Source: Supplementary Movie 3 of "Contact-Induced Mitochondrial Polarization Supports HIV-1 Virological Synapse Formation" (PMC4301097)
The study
The authors mix HIV-1-infected T cells with uninfected CD4 T cells and use fixed and live imaging to ask how organelles and the viral structural protein Gag are arranged inside the infected cell, with and without cell-cell contact.

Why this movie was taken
It is one of the live recordings following infected cells as they meet target cells. Jurkat CD4 T cells infected with HIV-1 carrying Gag-GFP (green, Gag) were loaded with MitoTracker (red, mitochondria) and mixed with unlabelled uninfected primary CD4 T cells. White outlines are drawn around two cells. No drug is mentioned. Each frame is a maximum-intensity projection through the cell depth, one every 2 min at 37°C; a clock is printed (30 min in the last frame). In the paper's live imaging, 0 min is initial cell-cell contact. Scale bar 5 µm.

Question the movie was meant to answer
Where are mitochondria and Gag in the infected cell over time, and does their distribution change in relation to contact with another cell?

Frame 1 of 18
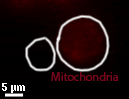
An HIV-1-infected Jurkat T cell, about 14 µm across, lies beside what is probably its target, an unlabelled primary CD4 T cell of about 8 µm. MitoTracker fills the larger cell and is absent from the smaller one, which fits that assignment.

In infected T cells, Gag is made in the cytosol and assembles into virions at the plasma membrane. When viral Env on the infected cell binds CD4 on a target, Gag and Env gather at the contact, the virological synapse, and virus passes directly across. In other T-cell contacts, such as the immune synapse, mitochondria move along microtubules toward the junction, where they can supply ATP and buffer calcium. The movie asks whether they do so here, and whether Gag moves with them.

For now the infected cell shows no clear polarity toward its neighbour. Its mitochondria give a weak signal through most of the cell, split almost evenly between the half facing the neighbour (about 54%) and the far half, with a modest concentration in the lower part, on the neighbour's side of centre but about 5 µm from the facing membrane. Projection through the cell depth would blur a finer arrangement. Only the MitoTracker channel is displayed here, so Gag's position cannot be judged. A narrow gap separates the outlines, so the pair has not yet met; no clock is printed.

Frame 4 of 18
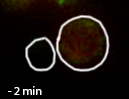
The infected cell is in its pre-contact state, with Gag spread around its periphery and not yet gathered toward the target. Gag-GFP forms a weak, patchy rim, divided about equally between the half facing the neighbour and the half away from it. One patch lies on the side away from the neighbour, small spots sit on the far flank, and more lies low in the cell near the mitochondrial concentration. The facing membrane has no distinct cap. The dimmer centre is probably the nucleus, which largely excludes Gag, and the patches may be cytosolic Gag or early assembly at the membrane. The overlap with mitochondria could simply come from projecting the depth.

Nothing moved: the opening frames show the same moment as separate markers and then merged, now clocked at −2 min. The target's trace of Gag signal is too close to background to suggest transfer, and the cells have not touched. This is the baseline for judging polarization.

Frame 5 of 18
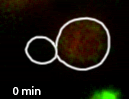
The target T cell has now met the infected cell, and their traced borders share a short stretch about 2–3 µm long, which the clock marks as 0 min. The target has also gone from an angular to a rounder outline, as a motile T cell might when it stops against a partner. Contact probably begins with Env binding CD4 and with adhesion molecules, neither labelled here.

The infected cell has not yet built a Gag cap. Gag remains in weak patches around the periphery, and the faint spots near the facing membrane are no stronger than those elsewhere. Its brightest mitochondrial focus has shifted from low in the cell to mid-height, but it has not come closer to the target: it was already on the contact side and still lies about 5 µm from the junction, and the contact-side half holds the same 54% of MitoTracker as before. This sideways shift could be slight rolling as the cell is touched or mitochondrial movement, and the signal is weak. Organelle polarity has therefore not started by the time of first contact; a persistent, growing concentration at the junction would show it.

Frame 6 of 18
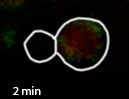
The two T cells are turning a touch into a broader adhesion: within 2 min their shared border has lengthened from about 2.5 to 4 µm and flattened, with the target's near side drawn straight against the infected cell. Env-CD4 binding and integrin adhesion, with actin remodelling, could spread a junction this fast, though none is labelled and the outlines are only traced.

The infected cell's contents lag behind this surface change. Its clearest Gag patch is on the flank away from the target, with weaker Gag near the junction and along the lower edge, so there is still no cap and no sign of Gag entering the target. Mitochondria remain spread through the cell, with their strongest focus still in the contact-side half, now lower and roughly 4 µm behind the junction. That persistence slightly favours a real bias toward the target, but the focus also lay low before contact, so rotation or chance remains possible.

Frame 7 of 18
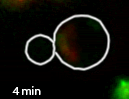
The infected cell now looks polarized toward its target. Its mitochondria, spread through most of the cell at 2 min, form a crescent about 9 µm long in the contact-side half, and that half's share of MitoTracker jumps from 60% to almost all of it. The densest part lies about 3 µm behind the junction. Microtubule motors could move mitochondria this far in 2 min, perhaps as the microtubule-organizing centre swings toward the contact, but microtubules are unlabelled. The contact-side half has not brightened, however, and total MitoTracker has halved, so the far half lost signal that did not visibly reappear near the junction. Packing in depth would be hidden by a maximum projection, but lost faint signal in this smoother image probably exaggerates the emptying. Rolling is a weaker explanation, because the Gag patch on the far flank has stayed in place.

Most visible Gag now lies along the target-facing edge of the crescent, brightest toward its upper end while mitochondria are densest lower down, as a diffuse band rather than a tight membrane cap. A faint, even Gag-channel haze across the target, not focused at the junction, gives no convincing sign of uptake. The target is rounder and the shared border is back to about 3 µm, so adhesion is not broadening steadily.

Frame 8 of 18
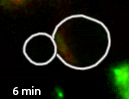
The infected cell is tightening its polarity toward the target. The mitochondrial crescent keeps its length, about 9 µm, but has thinned from roughly 4-5 to 2-3 µm and now hugs the contact-side border, probably packed between the nucleus and the membrane. Continued transport along microtubules would do this, though loss of the weakest signal could also make the band look thinner.

Gag remains with the mitochondria, strongest on the crescent's target-facing side and now within about 1 µm of the junction. It is still a diffuse band that extends beyond the contact, so synaptic assembly is not yet evident. The far-flank Gag patch has faded almost completely; it may have redistributed, bleached or dropped below detection, and can no longer serve as a landmark against rolling.

The shared border has widened again, from about 3 to 4 µm, with the target bulging into the infected cell, so adhesion is fluctuating but held. The target shows no Gag uptake. A Gag-rich neighbour is moving closer on the opposite side without touching.

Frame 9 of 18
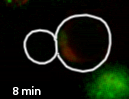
The infected cell is holding its polarity toward the target for a third frame, making a momentary fluctuation less likely. Its mitochondria still form a crescent, densest just below the junction, with a faint tail now curving under the dark interior. That shape fits mitochondria wrapped around one side of the nucleus, which is unlabelled.

Gag and mitochondria are drawing further apart along the crescent, a difference already present at 4 and 6 min: their brightest points, about 3 to 4 µm apart then, are now about 5 µm apart. Gag is strongest at the upper end, beside the upper part of the junction, while MitoTracker dominates below. The two therefore share a pole without strictly moving as one. Gag remains diffuse and extends past the contact, so I still see no synaptic cap, and the target shows no Gag uptake.

Adhesion is steady: the shared border stays near 4 µm but has flattened. The Gag-rich neighbour has spread or shifted toward the infected cell's opposite lower flank, and its haze reaches the outline. The crescent has not turned that way, although projection cannot show whether those two cells truly touch.

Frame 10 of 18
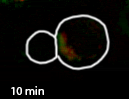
The infected cell is keeping Gag and mitochondria at the contact-side pole, and the two now look layered: Gag forms a narrow band nearest the junction, with mitochondria mainly about 1 µm behind it, including at the upper end where Gag dominated before. They still overlap lower down. Gag may be collecting near the membrane while mitochondria stay in the cytoplasm beside the probable nucleus, although the sharper image could simply be resolving an existing arrangement. Gag is within about 1 µm of the junction but not in a compact cap, and the target shows no clear uptake.

Faint mitochondrial fragments are visible in the far half, and the contact-side half's share of MitoTracker is about 86%, down from 98% at 6 min. Some mitochondria may have returned, or the sharper image may be recovering dim signal that was lost before; either way the bias is strong but incomplete.

Adhesion has broadened modestly, with the shared border near 5 µm and the target's near side flat against it. The Gag-rich neighbour has left the field or imaged depth, and the polarity persists without it.

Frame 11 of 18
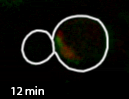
The infected cell keeps its polarity while adhesion loosens slightly: the shared border shortens from about 5 to 4 µm and the target rounds up. Because this is within the earlier range, it looks like a junction being continually remodelled rather than the start of detachment. The dense mitochondrial crescent stays in place, but the bias is weaker: the contact-side half's share of MitoTracker slips to about 80%, from 86% at 10 min and 98% at 6 min, so some mitochondria may be spreading back.

The layering seen at 10 min persists, so it is less likely to be a chance of one sharper image. Gag is now clearest as a patch about 3 µm long facing the junction, with mitochondria behind it and extending past both its ends. This could be Gag beginning to concentrate at the synapse, but it still sits about 1 µm inside the traced membrane, and weaker Gag continues along the crescent's outer edge, below the contact. I would not yet call it an assembled cap.

The far half holds dim MitoTracker, brighter than the surroundings, whereas its faint Gag haze matches the haze outside the cell and so need not be its own. The target shows no Gag above background, so transfer remains undetected.

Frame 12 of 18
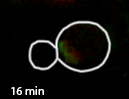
The infected cell has kept Gag and mitochondria at its contact-side pole for another 4 min (the clock skips from 12 to 16 min), so the polarity now looks like a sustained state. Gag still faces the membrane with mitochondria behind it, supporting a real layering. The brightest Gag spot lies about 1 µm inside the outline, but at the upper edge of the junction and slightly beyond it. From there Gag trails along the crescent and overlaps the mitochondria lower down, so it is polarized without forming a centred synaptic cap.

Mitochondria have drawn back from the upper tip, where they previously extended past Gag. Their band is shorter, broader and dimmer, which could reflect loosening of the pack, slight rotation, or MitoTracker bleaching and focus.

Adhesion holds while narrowing to about 3 µm. The target sits a little lower against its partner, perhaps crawling over it, which may explain Gag's off-centre position. The target still shows no convincing Gag.

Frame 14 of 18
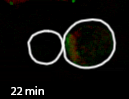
The infected cell keeps Gag and mitochondria mainly at its contact-side pole through 22 min, but less exclusively as adhesion narrows. The shared border grows to nearly 4 µm at 18 min, then shrinks to about 2–2.5 µm by 22 min while the target rounds up. Over the same interval the contact-side half's share falls from about 93% to 71% for Gag and from 95% to 80% for MitoTracker. The two could be linked, but the 22 min image is much sharper and would recover dim far-half signal, so this interval alone cannot say whether polarity follows contact width.

Gag gathers at 18 min into a bright spot facing the lower junction, but by 22 min it is again a thin band, now closer to the membrane, brightest beside and just above the contact. The spot could be a brief Gag cluster that dispersed or left focus; it did not become a stable cap or enter the target detectably.

Mitochondria look diffuse across the contact-side half at 18 min, probably partly blur, then resolve into a crescent about 8 µm long behind Gag. Its reach beyond Gag's upper end has returned, so the earlier withdrawal was not lasting.

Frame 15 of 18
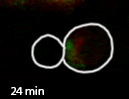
The infected cell is separating Gag from its mitochondria more clearly while keeping both at the contact-side pole. Gag has broadened from a thin band into a patch about 2 µm deep, brightest behind the upper part of the junction. The neighbouring mitochondria lie farther back, about 3 to 4 µm from the contact, overlapping Gag mainly lower down. This strengthens the layered reading and argues against Gag simply riding on mitochondria: Gag may be collecting near the plasma membrane, where it assembles, while mitochondria stay in the cytoplasm beside the probable nucleus. Slight rotation or a focus change could also widen the spacing, and the frame is softer and its MitoTracker dimmer.

Gag is now better aligned with the contact, but a second strip follows the lower edge beyond it, so this is still a polarized pool, not a compact cap. The target remains attached, its shared border back to just over 3 µm as the pair drifts together, and shows no Gag uptake.

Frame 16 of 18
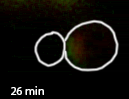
The infected cell keeps its polarity at 26 min and keeps Gag and mitochondria apart: Gag peaks about 1 µm from the junction and mitochondria about 3 µm from it, a spacing of roughly 2 µm that is at least as wide as at 24 min. Gag's bright patch beside the upper junction has given way to a dimmer, more even band about 5 µm long that spans the contact and extends slightly past it, still roughly 1 µm inside the traced membrane. The mitochondria form a diffuse band behind, and the two grade into each other over a broader zone. Both signals are softer, so defocus could account for that blurred boundary, and for the fading of the Gag strip along the lower edge.

The layering has now held through a change in Gag's shape, so it is a steadier feature than the bright spots, which look transient within a more stable polarized pool. That pool has not built into a compact synaptic cap. The target has become slightly taller and narrower while staying attached along about 3 µm, and the pair drifts together. Faint specks in the target match those outside the cells, so they are not evidence of Gag transfer.

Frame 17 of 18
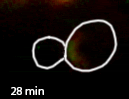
The infected cell packs both markers closer to its target at 28 min. Gag forms a compact patch about 5 µm long spanning the junction, with almost all detectable Gag now in the contact-side half, its strongest bias so far. Mitochondria resolve into a crescent behind it and past both its ends, curved around the dark, probably nuclear, interior. The crescent has come forward, to about 2 µm from the junction from about 3 µm at 26 min, so the layers are closer and overlap more, with Gag still in front. The Gag patch is about 2 µm deep, so it reads as a pool near the membrane rather than a thin assembled cap.

The target has elongated and tapers into the junction, which holds at about 3 µm. It may be pulling or crawling while adhesion resists, though its outline is traced.

One Gag-channel spot in the target now stands above the earlier specks. It lies on the far side, about 7 µm from the contact, with no visible path from the junction. It could be transferred Gag, a particle above or below the cell, or noise; a single frame cannot establish transfer. In a companion movie of transient contacts, similar spots appear in targets that are not touching the outlined infected cell.

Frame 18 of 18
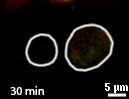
The two T cells have separated, and the infected cell has lost most of its polarity. A gap of about 2 µm now replaces the 3 µm junction, and the target has rebounded from its tapered shape to a round one, consistent with the stretching at 28 min being the last pull before adhesion gave way. The infected cell's traced outline has also contracted by about a fifth in area, to about 12 µm across.

Gag's patch beside the former junction is gone, replaced by weak Gag near the centre, along the lower edge and on the far flank. MitoTracker again reaches the far half, which now matches the near half, leaving a modest concentration low on the target's side, much as before contact. Total MitoTracker is almost unchanged from 28 min, so the signal was redistributed rather than lost. Polarity therefore probably depended on contact: it survived fluctuations in junction width but not detachment, and in a companion movie another infected cell lost its bias within one frame of separating. Which came first within these 2 min is hidden. Rolling that turned the crescent toward or away from the objective could also look like dispersal in projection, and changed focus may reveal more faint signal.

The Gag-channel spot in the target has vanished, so lasting Gag transfer remains undetected.

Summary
An HIV-1-infected T cell can direct its contents toward an uninfected CD4 T cell once the two adhere. In other work, Env-CD4 binding and adhesion molecules build this synapse (PMC4270788), and engaging the adhesion molecule LFA-1 alone draws the microtubule-organizing centre toward the contact (PMC5068534); none of these is labelled here. Before contact (−2 min), the infected cell had patchy peripheral Gag and widespread mitochondria, slightly concentrated low on the target's side. The cells touched at 0 min with no shift yet. By 4 min, mitochondria formed a crescent in the contact-side half with most visible Gag along its target-facing edge, and by 6 min the crescent lay closest to the junction. From 10 to 28 min, Gag stayed nearest the target with mitochondria 1–2 µm behind, probably beside the nucleus, although overlap varied and some mitochondrial signal reappeared in the far half. Adhesion fluctuated between about 2 and 5 µm. The target tapered at 28 min, and by 30 min the cells had separated and both markers had spread out again. I saw no compact Gag cap and no lasting Gag transfer.

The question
In this cell, mitochondria and Gag became biased toward the target within about 4 min of contact, stayed so until 28 min, and largely lost that bias on separation at 30 min. Frames 4 and 5 give the baseline, frame 7 the onset, frames 10, 15 and 16 the layered arrangement, and frame 18 the reversal. The movie answers clearly that the distribution changed with contact, but by itself only partly whether contact caused it: it follows one pair, with one pre-contact time point and one after separation. Companion movies point the same way: an infected primary T cell gained bias within 2 min of contact and lost it within 2 min of separating, and an infected cell making only brief contacts never polarized. A slight mitochondrial bias preceded contact. Projection, weak signal and changing focus leave cell rotation possible and cannot place Gag at the membrane; total MitoTracker fell by half as polarity appeared, so the emptying of the far half is probably exaggerated.

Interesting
1. Polarity collapsed within 2 min of detachment, yet while the cells were attached it did not track junction width. Continuing engagement may hold organelles in place, or lost polarity may release the junction. I am fairly confident of the association, since a second pair behaved alike, but not of its direction. Faster 3D imaging with a microtubule-organizing-centre marker, and acute blockade of Env-CD4 or integrins, would test this.

2. Gag repeatedly lay nearer the target than mitochondria, most clearly at 24 and 26 min, so both may follow a shared polarity cue but stop at different places. I am fairly confident of the layering here, less of its cause or generality: in the companion primary T cell, Gag led mitochondria very little. Membrane and nuclear labels with 3D imaging would define the layers; partial microtubule disruption could test whether they depend on the same tracks.

3. About 28 min of contact gave no stable Gag cap or detectable transfer, and the bright Gag spot at 18 min was transient. In other live imaging, Gag began to redistribute 3–6 min after adhesion and was prominent at 36 min (PMC6334456), so this contact may have polarized on time but broken too early. Weak signal makes my confidence low. Many pairs, imaged with sensitive 3D Gag tracking and followed by fusion assays, would show whether contact duration predicts transfer.

